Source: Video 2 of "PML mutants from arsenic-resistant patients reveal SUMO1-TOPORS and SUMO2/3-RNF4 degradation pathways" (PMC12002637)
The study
The authors ask how arsenic, a drug used against acute promyelocytic leukemia, acts on the PML protein. They put YFP-tagged wild-type PML-V, or versions carrying mutations found in patients, into human U2OS cells that lack their own PML (PML −/−), and compare them by live imaging and biochemistry.

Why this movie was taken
It is the arsenic-treated, wild-type PML condition in a set of six movies (three PML forms, each with and without arsenic). Cells were given 1 µM arsenic. The only colour, green, is YFP fluorescence from YFP-PML-V; PML is normally found in non-membranous nuclear structures called PML nuclear bodies. DNA and cell outlines are not marked. Single panel with several cells; each image is a maximum-intensity projection of 5 deconvolved planes 2 µm apart. Images every 15 min over a stated 15 h; no clock is printed, and the file has more frames than this requires, some repeated. Scale bar 5 µm.

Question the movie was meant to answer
What happens, if anything, to the number, size and brightness of wild-type YFP-PML bodies over time in arsenic?

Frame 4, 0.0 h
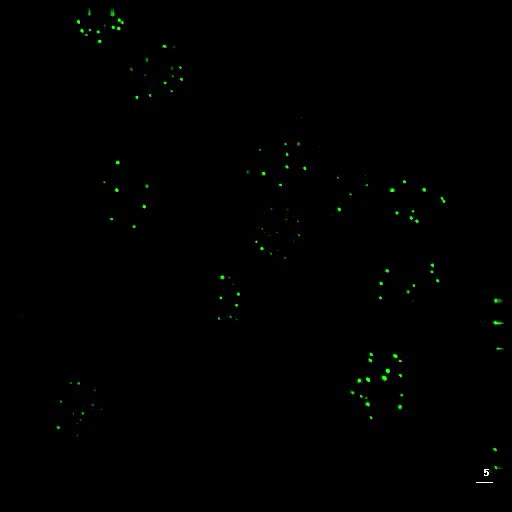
PML protein assembles these nuclei's PML bodies, non-membranous condensates in which it self-associates through its RING, B-box and coiled-coil regions. SUMO attached to PML helps recruit partner proteins. Because these U2OS cells lack their own PML, every visible body must be built from YFP-PML-V, so the signal reports where this one isoform is concentrated.

Other work shows that arsenic engages PML's cysteine-rich domains and drives its SUMOylation. The ubiquitin ligase RNF4 then recognises the SUMO chains and marks PML for proteasomal degradation. The movie tests whether the bodies change in number, size or brightness along that route; neither SUMO nor ubiquitin is visible here.

For now the cells look well stocked with PML. About a dozen clusters of bodies each probably mark one nucleus, though without a DNA marker the boundaries are inferred. Most hold roughly 5 to 15 compact bodies, about a micrometre across or smaller. Almost no signal lies between them, so PML appears concentrated in bodies, although the display contrast could hide a dilute nucleoplasmic pool. Cells differ at the outset: one nucleus holds many large, bright bodies while others have small, faint ones, probably reflecting unequal expression. Each nucleus is therefore best compared with its own starting state.

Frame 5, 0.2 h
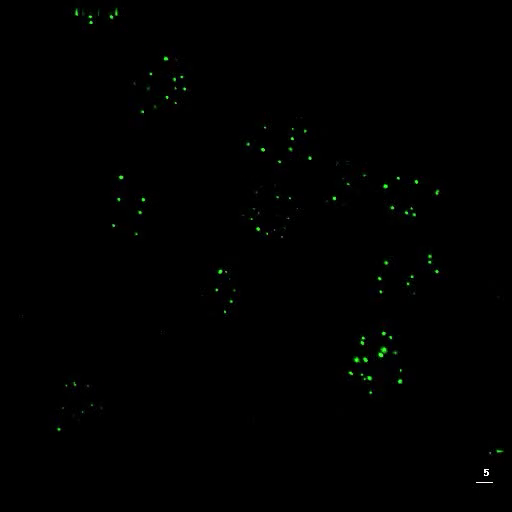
PML bodies are holding together through this first interval, with no sign yet of a net loss of YFP-PML. The brightest nucleus keeps about 16 recognisable bodies, and the neighbouring clusters largely keep theirs. Two large bodies near its centre now lie closer together and one looks bigger, but overlap in the projection could produce this, so it is not evidence of fusion. Small brightness changes, including among the faintest bodies, are probably focus.

The main change is that whole nuclei moved by up to several micrometres in different directions, which points to cell movement rather than stage drift. Bodies within each nucleus roughly keep their arrangement, as expected if surrounding chromatin confines them. The right-edge bodies disappear as that cell probably leaves the field, not through degradation.

In other work, arsenic-induced SUMOylation precedes PML loss, which takes hours, so modification may already be under way unseen.

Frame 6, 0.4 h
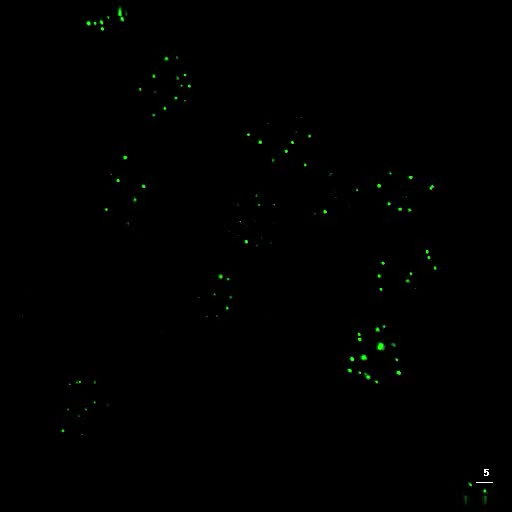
Two large PML bodies in the brightest nucleus have probably coalesced. The touching central pair is now one larger, brighter body that carries roughly the pair's combined signal, while its neighbours keep their arrangement and the count drops by two. A maximum projection does not add the signals of stacked bodies, so this favours real merging over overlap. Coalescence would redistribute YFP-PML without destroying it, and the nucleus as a whole has lost none. In other work arsenic enlarges PML bodies within about an hour (PMC3445614), although two studies found body number rising at 1 h (PMC3889398) or unchanged at 2 h (PMC9122205), so one merger cannot be credited to the drug.

Elsewhere, a decline may be starting. The right-hand nucleus is down by about a third since 0 h and the lower central nucleus by about as much, although most of their bodies can still be found. In the dimmest central nucleus several tiny bodies have faded while its largest persists. These nuclei also moved, and the planes are 2 µm apart, so refocusing could still explain a fall this early. Cells continue to migrate, and more bodies at the top edge reflect a nucleus entering the field, not new assembly.

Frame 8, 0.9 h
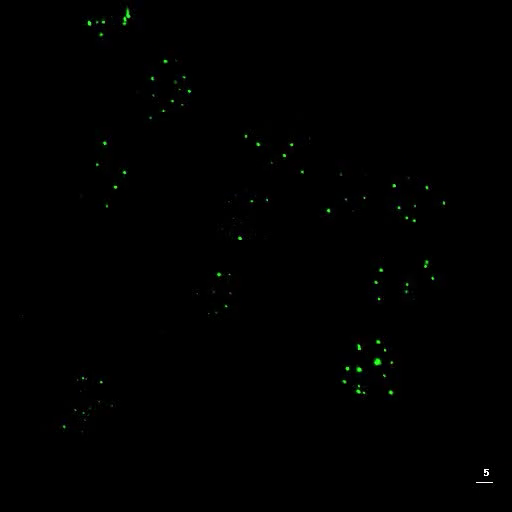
YFP-PML is now falling in most nuclei, the first clear net loss. Across the ten nuclei that can be followed, the bodies together carry about a fifth less signal than at 0 h. The right-hand nucleus, one of the best stocked at the start, has lost nearly half its signal while seven or eight of its bodies remain in place, so individual bodies are dimming rather than merging. The lower central nucleus is also down by about half. A change of depth could dim any one nucleus, but a fall shared by so many fits early PML degradation better; neither SUMO nor ubiquitin is shown.

In the brightest nucleus, consolidation continues beside a first small loss of about a tenth. Its large central body stays single and bright while the nucleus shifts several micrometres, which strengthens the merger reading. A second pair, separate before, now forms one elongated body, probably two condensates in contact that have not yet rounded up. Another pair, in a nucleus above, has drawn together but still shows two lobes. Bodies also collide without the drug, so arsenic need not drive these contacts.

The left nucleus moved with its bodies broadly keeping their arrangement, so cells are still motile.

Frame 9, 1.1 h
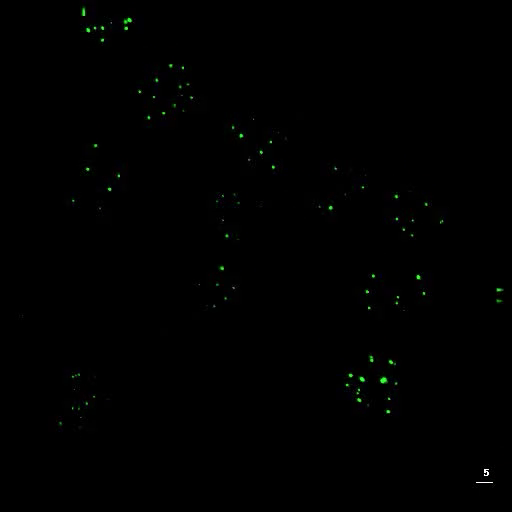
PML bodies are still meeting and probably merging while YFP-PML keeps declining. The bodies followed so far now carry about 28% less signal than at 0 h. The brightest nucleus is down by about a fifth although it keeps about thirteen bodies, and the right-hand nucleus has less than half its starting signal with seven bodies still visible. Loss without matching disappearance of bodies means the condensates are being thinned in place.

In the nucleus above the brightest one, the two-lobed pair is now a single brighter body while its neighbours keep their places, as expected if the condensates coalesced; overlap in depth remains possible. The brightest nucleus keeps its large central body. Its elongated body, however, again shows two lobes, so those condensates are touching or overlapping rather than fused. Contact need not lead quickly to fusion, perhaps because this scaffold is not very fluid: in other cells PML-V exchanges very slowly at bodies (PMC2854101).

Faint bodies in the upper-left nucleus have brightened, so focus also contributes, and that nucleus keeps its full starting signal. Bodies in the upper central nucleus moved by unequal distances and drew closer, so it probably turned or changed shape. The pair at the right edge marks a nucleus entering the field, not new assembly.

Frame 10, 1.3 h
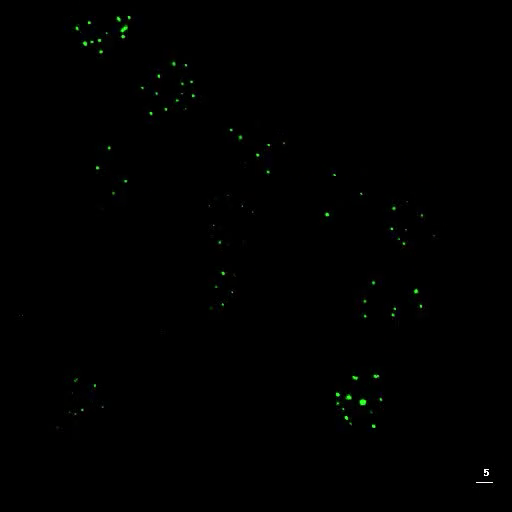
PML bodies keep coming into contact in the brightest nucleus, but few finish merging. Its large central body is still single and now looks rounder and more compact, as expected of a condensate relaxing after coalescence. The elongated body has swung to a new orientation without resolving into one, and the small body beside its larger neighbour stays attached as a second lobe. Two tiny neighbouring bodies now appear as one, through merger or loss of focus. This fits a viscous or gel-like scaffold that lets bodies stick before they fuse.

YFP-PML continues to drop elsewhere, to about two thirds of its 0 h signal overall. The right-hand nucleus has dimmed in every image so far and now holds under a third of its start, a persistence that focus flicker does not easily explain. Small bodies also dimmed or vanished in the left and dimmest central nuclei, but those drops are sudden and could be depth. The upper-left nucleus shows no decline; its bodies have even brightened slightly, so neither bleaching nor a shift of the whole field explains the losses.

The brightest nucleus's central body travelled roughly 9 µm. The top nucleus moved further into view, revealing existing bodies, while the right-edge pair left.

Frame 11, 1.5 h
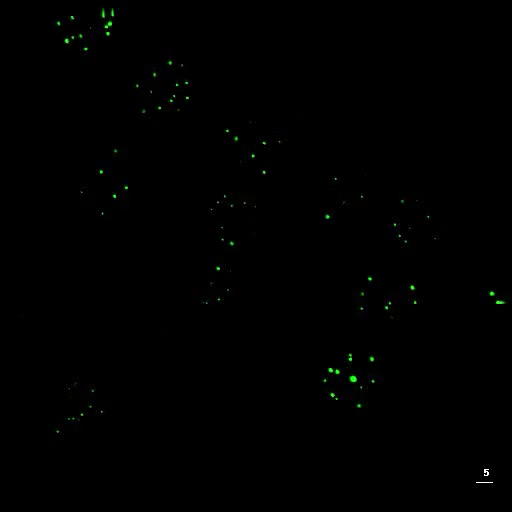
PML bodies in the brightest nucleus are both merging and separating on contact. One two-lobed body is now single and rounded, as expected if its condensates coalesced, whereas another has opened into two neighbouring bodies. That second pair was therefore only touching or overlapping in depth, so a two-lobed shape does not reliably predict fusion. The large central body remains single and bright while the nucleus travels about 7 µm. One tiny body is no longer visible, through merger, loss or focus.

YFP-PML holds level overall in this interval, at about two thirds of its starting signal. Small bodies reappear in the dim central and left nuclei, so focus caused much of their latest disappearance. The right-hand nucleus goes the other way: it falls by another third, main bodies included, to about a fifth of its 0 h signal while still showing most of its bodies as faint dots. This steady dimming in place is the best evidence so far for PML depletion, and it comes from a nucleus that began well stocked.

Bodies at the right edge mark a nucleus moving into view. The streaked bodies there and along the top are probably image-edge artefacts, not stretched condensates.

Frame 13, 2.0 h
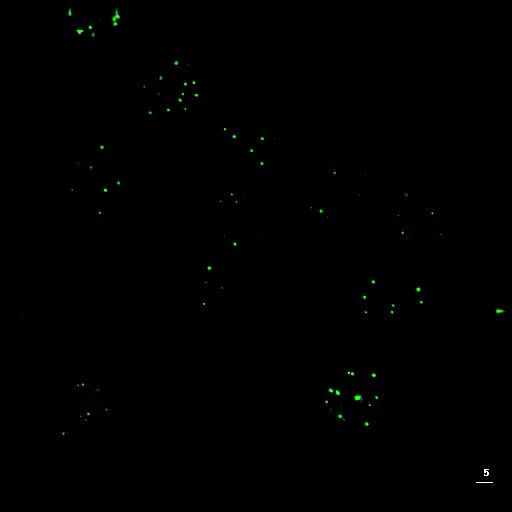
PML bodies in the brightest nucleus keep their number but not their full content. About a dozen bodies hold their arrangement while the nucleus travels roughly 5 µm, so consolidation has slowed, yet their combined signal is now about a third below its start. A close pair swings through nearly a right angle yet stays two bodies, which shows that condensates can be neighbours without fusing. The large central body is still single but less round, so its earlier rounding was not lasting evidence of relaxation. A small body beside its larger neighbour has dimmed.

The right-hand nucleus is close to empty of visible PML, with about an eighth of its starting signal in a few faint dots. The central nuclei show fewer tiny bodies while their largest persist. Absorption into larger bodies is unlikely, because those do not brighten, which leaves depletion or depth. The upper-left nucleus keeps essentially all its signal, so cells differ widely in how fast they lose PML. The nucleus above the brightest one keeps its seven bodies at about four fifths of their original signal.

Two bodies in the top nucleus now touch, while others there leave the field.

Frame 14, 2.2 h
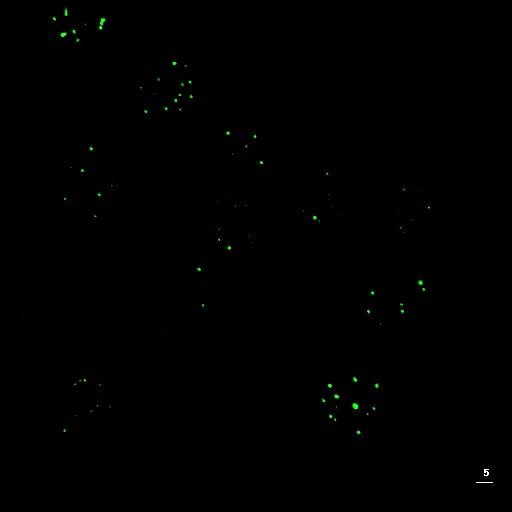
PML bodies are still shifting between contact and separation as their nuclei turn, against a continuing slow loss of YFP-PML. In the brightest nucleus, the small pair at its upper edge is now one slightly elongated body, probably touching or starting to coalesce. Another close pair moved apart from about 2 to nearly 4 µm, so closeness did not commit these condensates to fusing. The large central body remains single.

In the nucleus above, bodies on one side moved down while those opposite moved up, the pattern expected of a rotation, here by roughly 25°; one has dimmed, but all seven persist. Such turning changes both depth and apparent spacing without any PML chemistry.

The right-hand nucleus is down to less than a tenth of its 0 h signal, and tiny bodies fade in the central and lower-left nuclei. Some bodies in the left and dim central nuclei brightened, so focus still adds noise to individual bodies. The decline is nonetheless broad: nine of ten followed nuclei now carry less signal than at the start, from about a quarter less to almost all of it. Only the upper-left nucleus is unchanged.

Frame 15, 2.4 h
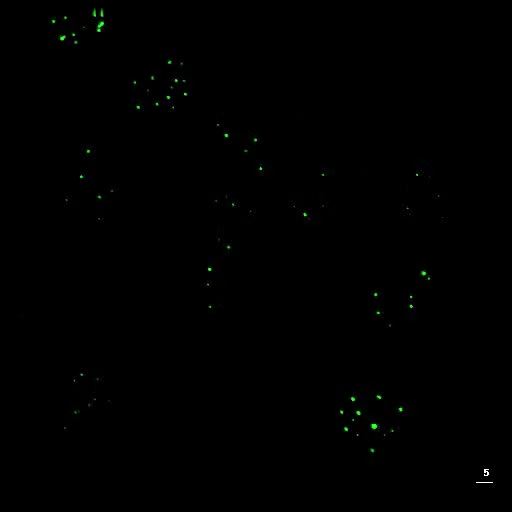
PML bodies in the brightest nucleus survive this interval with their number essentially unchanged, so consolidation has paused, but they are losing YFP-PML. All twelve or so can be followed as the nucleus travels roughly 8 µm and turns slightly, yet together they carry almost 40% less signal than at 0 h. The number of bodies therefore lags behind the amount of PML. Two neighbours on its lower side separate from under 2 to nearly 4 µm, again showing that proximity does not commit condensates to fusion. The merged body at its upper edge stays single but elongated, consistent with incomplete coalescence or persistent overlap.

The nucleus above keeps turning in the same direction, with its seven bodies retained at about three quarters of their original signal, so its bodies are probably carried by the whole nucleus.

Across the ten followed nuclei, about half the starting signal has gone. Small bodies in dim nuclei still change in opposite directions: one brightens and another fades in the right-hand nucleus, and a faint body reappears in the central group. Focus probably dominates those swings, but not the trend beneath them. Initial stock does not predict the loss: the well-stocked right-hand nucleus has lost over 90%, the less stocked upper-left one nothing.

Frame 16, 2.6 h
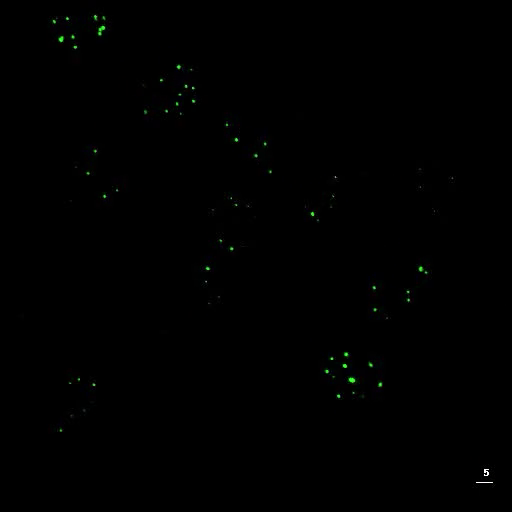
PML bodies in the brightest nucleus are carried along as a set while the nucleus travels about 15 µm and turns by roughly 35° in the image plane. Most of its bodies can be matched after that rotation, so they probably stay confined by chromatin. One tiny body is missing from its expected place beside a larger neighbour that now looks lobed. It may have docked there, though loss of focus is equally possible. The large central body has become more elongated, perhaps because turning shows it from another side.

YFP-PML hardly changes overall in this interval, remaining near half of its 0 h signal. The nucleus above retains all seven bodies. In the top nucleus, a touching pair now looks like one compact body, a possible merger.

The right-hand nucleus has lost its last clear body and shows only faint dots. This ends a fall that has continued in every image from a well-stocked start, so depletion is a better account than a passing change of depth, though its cell is also drifting. Small bodies have brightened in the upper central and lower-left nuclei, so focus still governs individual swings.

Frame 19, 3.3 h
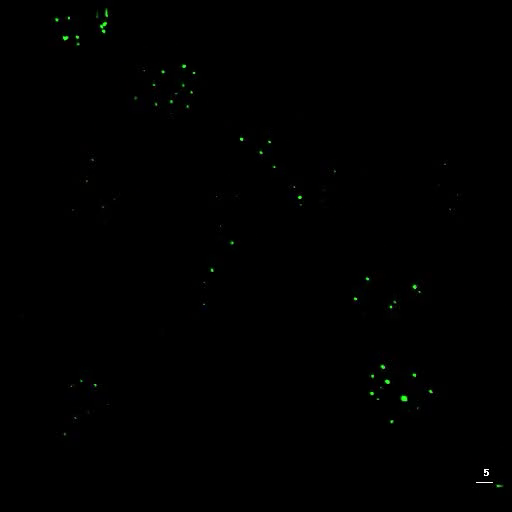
YFP-PML falls again, now mostly in nuclei that already hold little, while the best-stocked ones lose only about a tenth. In the left nucleus every body dimmed together, mostly in the second half of the interval. A change this sudden and uniform suggests loss of focus, although PML degradation could look similar and recovery would distinguish them. Smaller bodies also weaken in the central, middle-right and lower-left nuclei, and one in the upper central nucleus fades out over two steps. The right-hand nucleus stays almost empty, which supports lasting depletion there.

The brightest nucleus travels about 16 µm and its bodies spread apart, so it probably flattened or tilted. Its central body looks larger as a tiny neighbour disappears, perhaps absorbed, while another faint dot appears. The nucleus above turns roughly 30° and keeps six clear bodies; its faintest is nearly gone. In the top nucleus, the body that looked merged appears two-lobed again, so that fusion was probably incomplete or only apparent.

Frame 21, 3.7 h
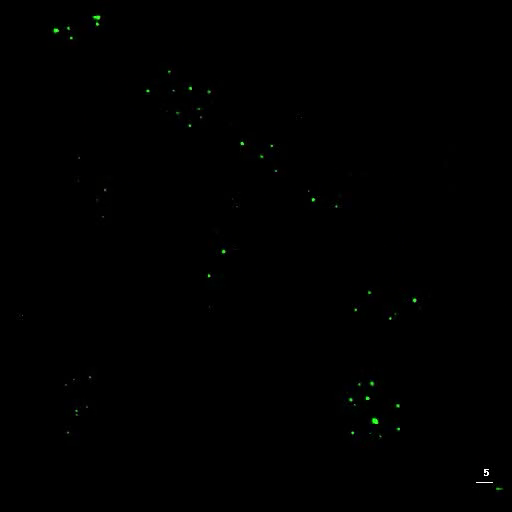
YFP-PML loss continues under strong focus changes and now shows in larger nuclei too. The left nucleus tests the focus reading: its bodies brightened together and then dimmed again, so its earlier uniform dimming was at least partly focus. One body in the upper central nucleus likewise faded and returned.

The right-hand nucleus goes from about four faint bodies to two and then essentially none, completing the strongest case for depletion of YFP-PML, though its cell could also have shifted in depth at the end. In the nucleus above the brightest one, two small companions faded while four main bodies stayed, and its signal fell by about a third. The upper-left nucleus, unchanged until now, shows fewer distinct bodies and about a third less signal after rearranging; turning could account for that. Degradation could erase small bodies first because they hold less PML.

The brightest nucleus travelled about 10 µm and turned roughly 30°, carrying nearly all its bodies, which together hold about half their 0 h signal. Its large central body persists, while one upper body weakened and a faint dot disappeared. No new merger is convincing.

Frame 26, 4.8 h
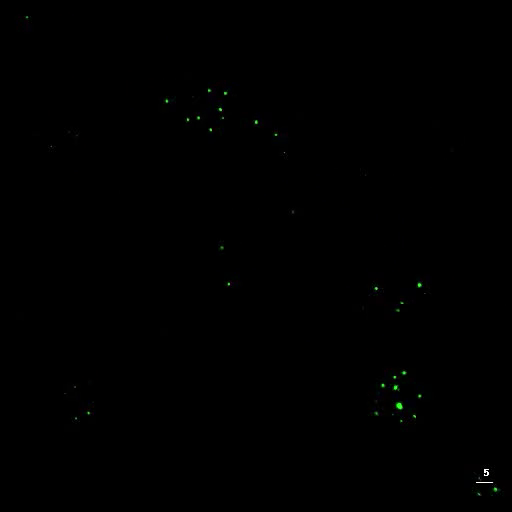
PML depletion remains uneven between cells. The middle-right nucleus loses its companion bodies first, then its one strong body fades, leaving a dim dot. Such a persistent decline fits RNF4-dependent degradation better than focus flicker, though neither SUMO nor ubiquitin is shown. The right-hand nucleus stays blank, and the left and lower-left nuclei keep only about three or four weak bodies each. In the nucleus above the brightest one, a left-hand body nearly disappears while four others persist.

Focus still contributes: the upper central nucleus dims and then regains two of its four bodies, and a central body fades and partly returns. The upper-left nucleus regains its signal within about half an hour, so its drop at 3.7 h was not depletion. The top nucleus loses several large bodies in about 15 minutes, more likely because it shifted in depth or out of view.

The brightest nucleus keeps its large central body and most neighbours, and its signal holds level at about half the starting value. Its large stock keeps bodies visible after losses that would hide those of a dimmer nucleus. A tiny body there may have docked onto a neighbour.

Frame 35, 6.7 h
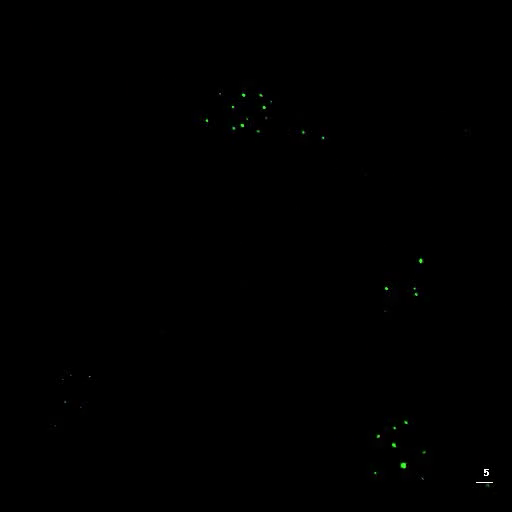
Arsenic-treated cells with little YFP-PML left are now losing their last visible bodies, while larger stocks shrink more quietly. The two central bodies weaken over successive frames, and neither can be seen by the end. The middle-right nucleus's dim dot briefly brightens and then disappears, and the left nucleus goes blank. This gradual, staggered loss favours degradation, although a change of depth cannot be excluded in any single cell. The lower-left nucleus loses its two brighter bodies within about half an hour, leaving only faint dots; that abruptness leaves focus as an alternative.

The brightest nucleus moves about 15 µm and keeps eight of its roughly ten bodies, but its combined signal falls by about a third. Its two smallest lower bodies fade, and its central body loses about a quarter, with no visible merger to account for either change. PML is therefore probably still being removed there, from a larger reserve. The nucleus above turns but keeps its four main bodies with no further loss.

The upper-left nucleus is the exception: it shows more small bodies than at 4.8 h and nearly all its original signal. The upper central pair fades and returns.

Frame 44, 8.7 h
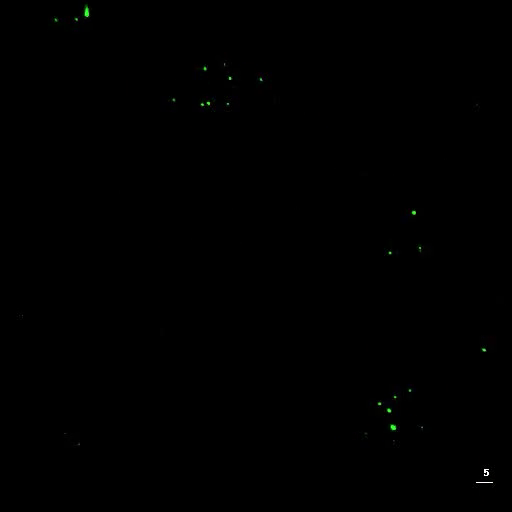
YFP-PML loss now reaches the upper-left nucleus, which had kept nearly all its signal until this interval, with small bodies going before large ones. It falls from about eleven bodies to about seven, mostly by 8.0 h. Its small bodies dim individually, with no merger to explain most of the loss, which favours degradation over absorption. Focus still matters, because its leftmost body faded and then returned.

The brightest nucleus travels about 11 µm and keeps five clear bodies, including its large central one, while the flanking bodies weaken. Its lower-left body was bright shortly before dimming, so that drop alone is not depletion. In the nucleus above, the close right-hand pair opened, then closed and dimmed to one weak body with a faint companion, while the top body stays bright. Larger condensates probably last longer because they hold more PML.

The upper central nucleus keeps one body of its pair, and the lower-left nucleus is nearly blank. Bright bodies at the top and right edges mark nuclei entering the field, not new assembly; these cells evidently still retain PML.

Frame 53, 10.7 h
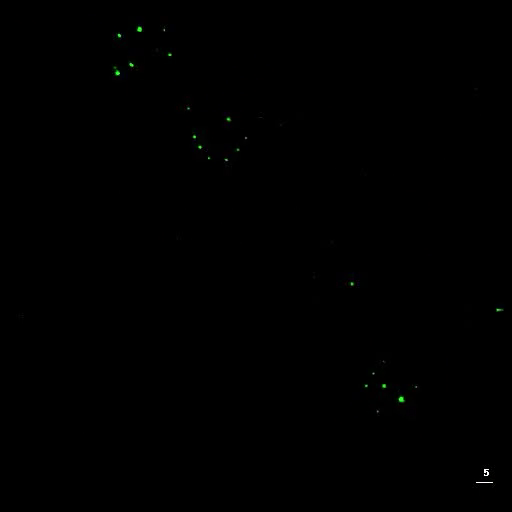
YFP-PML depletion continues nucleus by nucleus, with small bodies still going first. The nucleus above the brightest one travels nearly 30 µm while falling from four bodies to one clear body. Its right-hand pair separates, then fades as two individual dots by about 10.2 h, so fusion does not explain the loss, and its left-hand body dims almost to nothing by 10.7 h. This stepwise loss fits degradation. The lower-left nucleus is blank. The upper central nucleus's remaining body stays bright until 9.8 h, then drops to a barely visible dot within one image; so abrupt a change could as easily be depth as degradation.

The brightest nucleus keeps its large central body and two neighbours, while four others remain only as faint dots. Its central condensate has hardly dimmed while the nucleus as a whole lost nearly a fifth of its signal, supporting a longer-lasting reserve in large bodies. Elsewhere the response is slower: the upper-left nucleus flickers but ends with about eight bodies, so its loss has stalled.

The top nucleus moves in with about six bodies, showing that some cells still hold substantial PML. The lone body near the right edge vanishes abruptly after 10.2 h, so a depth shift is as likely as degradation.

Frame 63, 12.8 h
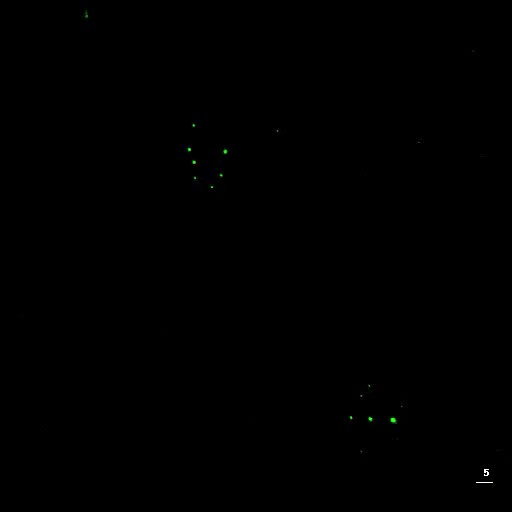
The nucleus above the brightest one loses its last clear body from view, but this step may not be degradation. At 10.9 h a companion body brightens beside it, and by 11.1 h the whole group is absent from its place. At that moment a weak body with two faint companions appears about 28 µm away on the right and moves about until it is lost by 12.4 h. It could be the same nucleus after a fast shift or another cell, so the last body's fate is open.

The surviving nuclei have almost stopped losing bodies. The brightest keeps its large body, two flanking bodies and four faint dots while moving about 6 µm; its left flanking body dimmed around 11.7 h and recovered, so that was probably focus. The upper-left nucleus keeps seven of eight bodies as it travels and narrows, probably by tilting. Continued PML synthesis, a large starting stock or a slowly degraded fraction might sustain these bodies.

The upper central nucleus's body, almost invisible at 10.7 h, returns at 11.1 h and then flickers, so its earlier disappearance was not loss. The top nucleus largely disappears between 11.1 and 11.3 h in one image, although its bodies reached 20 µm inside the field; either a fast exit or a shift in depth could explain that.

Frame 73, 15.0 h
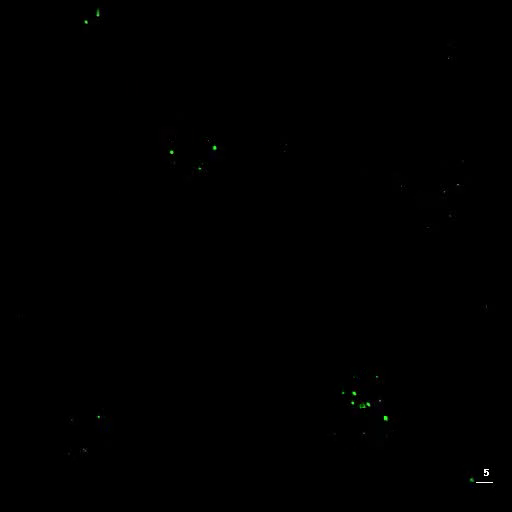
YFP-PML loss resumes in the upper-left nucleus, whose seven clear bodies fall to four by 14.6 h. The others dim without drawing together, which favours degradation over fusion, although the nucleus was also turning. The brightest nucleus keeps its large body and both flanking bodies through 14.6 h at about a quarter of its starting signal, while its upper dots fade and return with focus. The extra bodies at 15.0 h are not new assembly: nearly every one sits exactly where a body was at either 14.6 or 13.9 h, so the last image overlays those two times and adds no later state.

Faint bodies gradually appear in the lower-left and right-hand regions, showing that some cells retain a little PML. They may be old nuclei returning to focus, new arrivals or weak resynthesis, so earlier "blank" readings need not mean complete loss. A single bright body also enters at the lower-right edge, moves inward by 14.1 h and is gone at 14.6 h, probably part of a well-stocked cell passing through.

Overall, arsenic-treated cells end with far fewer YFP-PML bodies. Body number fell later than signal, and starting stock did not predict which nuclei emptied first. The decline is consistent with known SUMO- and RNF4-dependent degradation (PMC3889398).

